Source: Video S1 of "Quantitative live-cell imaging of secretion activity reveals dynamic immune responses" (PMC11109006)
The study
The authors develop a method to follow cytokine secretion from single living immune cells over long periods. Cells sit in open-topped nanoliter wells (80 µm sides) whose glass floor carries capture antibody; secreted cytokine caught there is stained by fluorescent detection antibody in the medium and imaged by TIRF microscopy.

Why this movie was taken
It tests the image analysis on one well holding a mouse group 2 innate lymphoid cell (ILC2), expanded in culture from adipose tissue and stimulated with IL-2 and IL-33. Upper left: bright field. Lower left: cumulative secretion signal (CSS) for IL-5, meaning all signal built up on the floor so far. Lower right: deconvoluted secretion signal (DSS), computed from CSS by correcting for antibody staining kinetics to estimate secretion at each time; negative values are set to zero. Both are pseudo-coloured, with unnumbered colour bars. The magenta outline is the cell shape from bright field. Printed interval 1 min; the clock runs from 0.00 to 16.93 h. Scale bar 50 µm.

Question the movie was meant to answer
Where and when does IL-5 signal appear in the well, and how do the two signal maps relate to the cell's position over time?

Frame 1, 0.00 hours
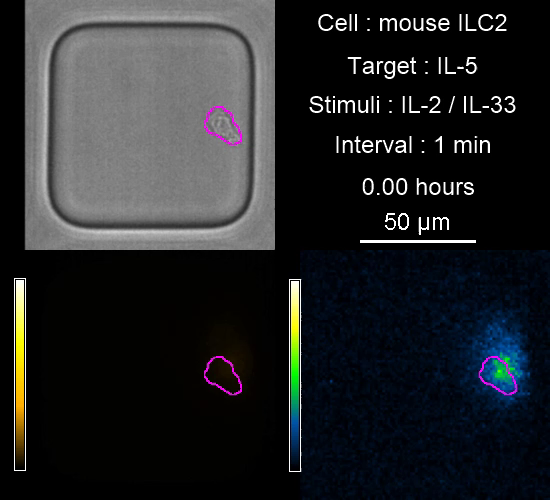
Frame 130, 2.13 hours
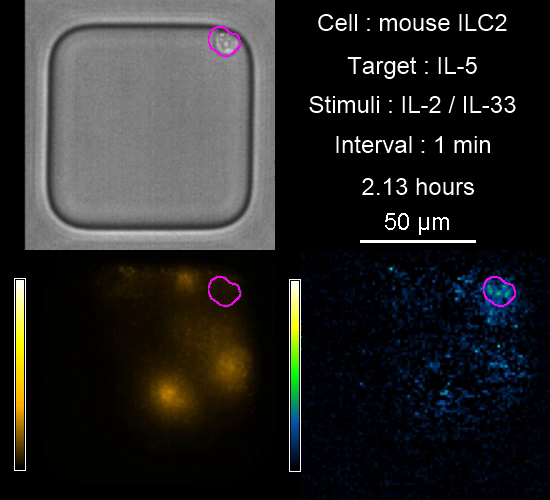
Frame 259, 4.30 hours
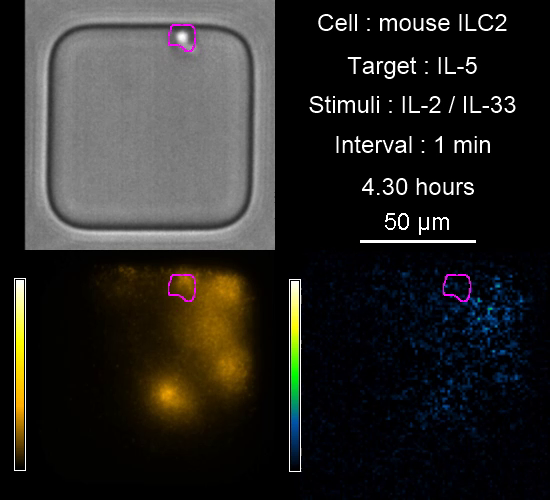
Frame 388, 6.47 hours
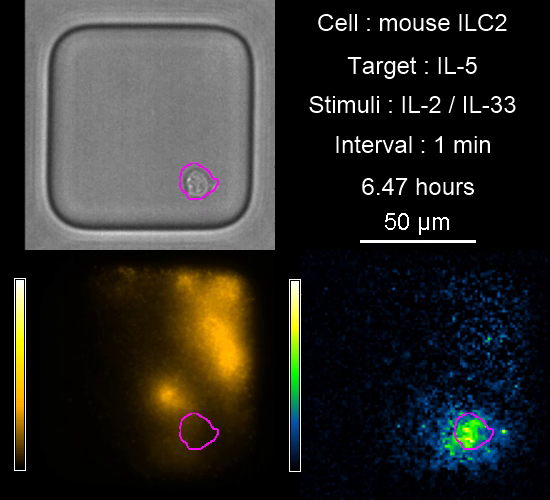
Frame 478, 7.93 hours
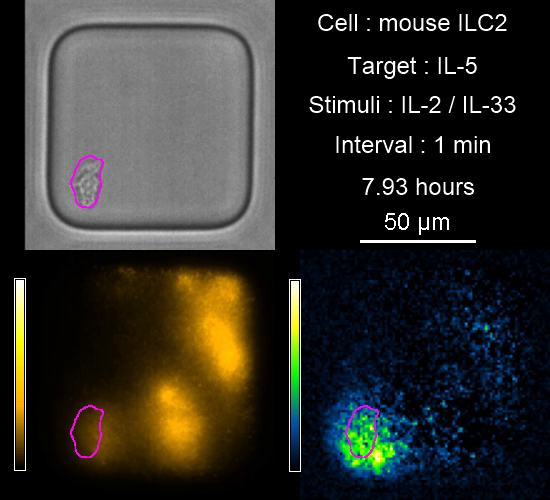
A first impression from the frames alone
Deposition almost vanishes during the long refractile stay, perhaps more completely than simple lifting predicts. Seen: at 3.87-4.47 h the ILC2 is refractile at the wall. At 4.30-4.33 h DSS shows no local rise or broad haze around it, only faint speckle over older deposits, and signal returns within minutes of settling at 4.50 h. At 9.20 h the cell is also refractile, but a faint smooth halo remains under it. Established: a small protein released some micrometres above the floor diffuses that distance in seconds, so much of it should still reach the capture antibody and give a broad, weak footprint. Inference: the empty floor at 4.30 h may therefore be a real, reversible pause in IL-5 release linked to weak adhesion, while 9.20 h is a lifted but still secreting cell. Loss through the open top, a cell high on the wall, or output already near the floor's detection limit could look the same.

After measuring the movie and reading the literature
Secretion map dims while cell leaves the floor
Once, for about half an hour, an immune cell left the sensing floor of its tiny well and far less new IL-5 appeared there; the cell being too high for the sensor explains this most simply, and a real pause in secretion is neither shown nor excluded.

An activated mouse ILC2 crawls over a floor coated with antibody that catches its IL-5. From 3.87 to 4.47 h it turns into a bright refractile spot at the wall, is nearly invisible at 4.43 h, and is back on the floor by 4.50 h. This is one long episode in one cell.

First, what went against me. My first measurement said only about 4% of deposition remained. It counted pixels hidden by the drawn outline as zero. With these filled in from neighbouring times, new deposition over the whole floor is about 27% of the rate just before (19-48% over the staining kinetics tried), and the raw cumulative signal slows from 8.7 to 5.3 (x1e-3/h) before returning to 6.8. So deposition drops, clearly but not to nothing. I also withdraw a claimed repeat in the human ILC2 movie: of two strongly blurred frames, one is dim and one bright, and the dim one coincides with smaller dips in both neighbouring wells.

What is seen: the secretion map at the cell is darker than at any other time except the blank ending. The map sets negatives to zero and is smoothed over about five minutes, which makes the darkness look more complete than it is. Slow staining of earlier deposits supplies much of the remaining rise: a projection with no new release predicts 0.00236 of the 0.00278 observed, and the remainder is centred near the old deposit, not the cell. The comparison with 9.20 h fails because that lift lasts only minutes.

What is untested: why. A cell high in an open 80 um well loses IL-5 through the top; a simple estimate keeps 26-30% at the rim and 56-65% at 40 um, overlapping what is measured. Lower heights would keep more than measured, and the bright spot suggests 10-40 um, though that simulation is crude. A real fall in release would also fit, and the off-centre remainder leaves room for it. Height, wall binding and release were not measured. I put lifting at about 75% and a real fall in release, alone or added, at about 20%.

The paper plots this event: Fig 1C at 4 h has no signal at the cell and Fig 1D-E show small, displaced signals. It warns that weak signals cannot be located and that these cells escape wells, but in the passages read it does not link the two. In the three papers opened I found no such link. The practical lesson is modest: a dark map need not mean a silent cell.

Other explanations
(1) Real, reversible fall in IL-5 release while off the floor, with or without lift losses: about 20%. For: residual deposition is not centred under the cell and a zero-release projection nearly fits; capture is below the model for a modest lift. Against: 1 episode in 1 cell, locked to focus loss, no independent readout of release; output also varies while on the floor. (2) Display, clipping or deconvolution alone: about 5%. DSS zeroing, 5-frame median and clipping exaggerate the darkness, but the corrected raw CSS slope also falls. (3) Death or permanent exhaustion: excluded for this cell; signal returns and later rises.

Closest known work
Nearest: PMC11109006 (source, opened), same cell and time plotted; it differs only in not linking the low signal to the cell leaving the floor, and that link, in 1 event, is what is left as new. PMC10482971 (opened, keyword passages; same group's ILC2 secretion imaging): secretion onset and transient IL-4 over hours; no lift-linked gap in the passages read. PMC10365996 (opened, keyword passages; plasmonic microwells): notes negligible motility in its tested cells and suggests trapping motile ones; no height-related gap in the passages read. PMC11254380 and PMC10165398: seen in search listings only, not opened.

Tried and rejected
First deconvolution with outline pixels as zero: withdrawn, it gave about 4% and a conflicting 10 um patch; redone in checks. Its injection test is superseded by a check, where 10-50% additions raise the fitted rate by 1.0-5.1, so such output would be seen on top of the residual. mmc4 frame 63 as a repeat: withdrawn, the other wells dip too and frame 60 goes the other way. 9.20 h as a control: rejected, too brief. DSS looking ahead in time to explain that halo: not supported; best match is the cell about 2 min earlier. Short refractile moments (2.23, 4.70, 8.83, 9.37, 10.83 h) last one to a few sampled frames; local DSS stays above background, and some (4.70, 9.37-9.40 h) dip, but they are too short to judge. Height from the bright spot: ambiguous.

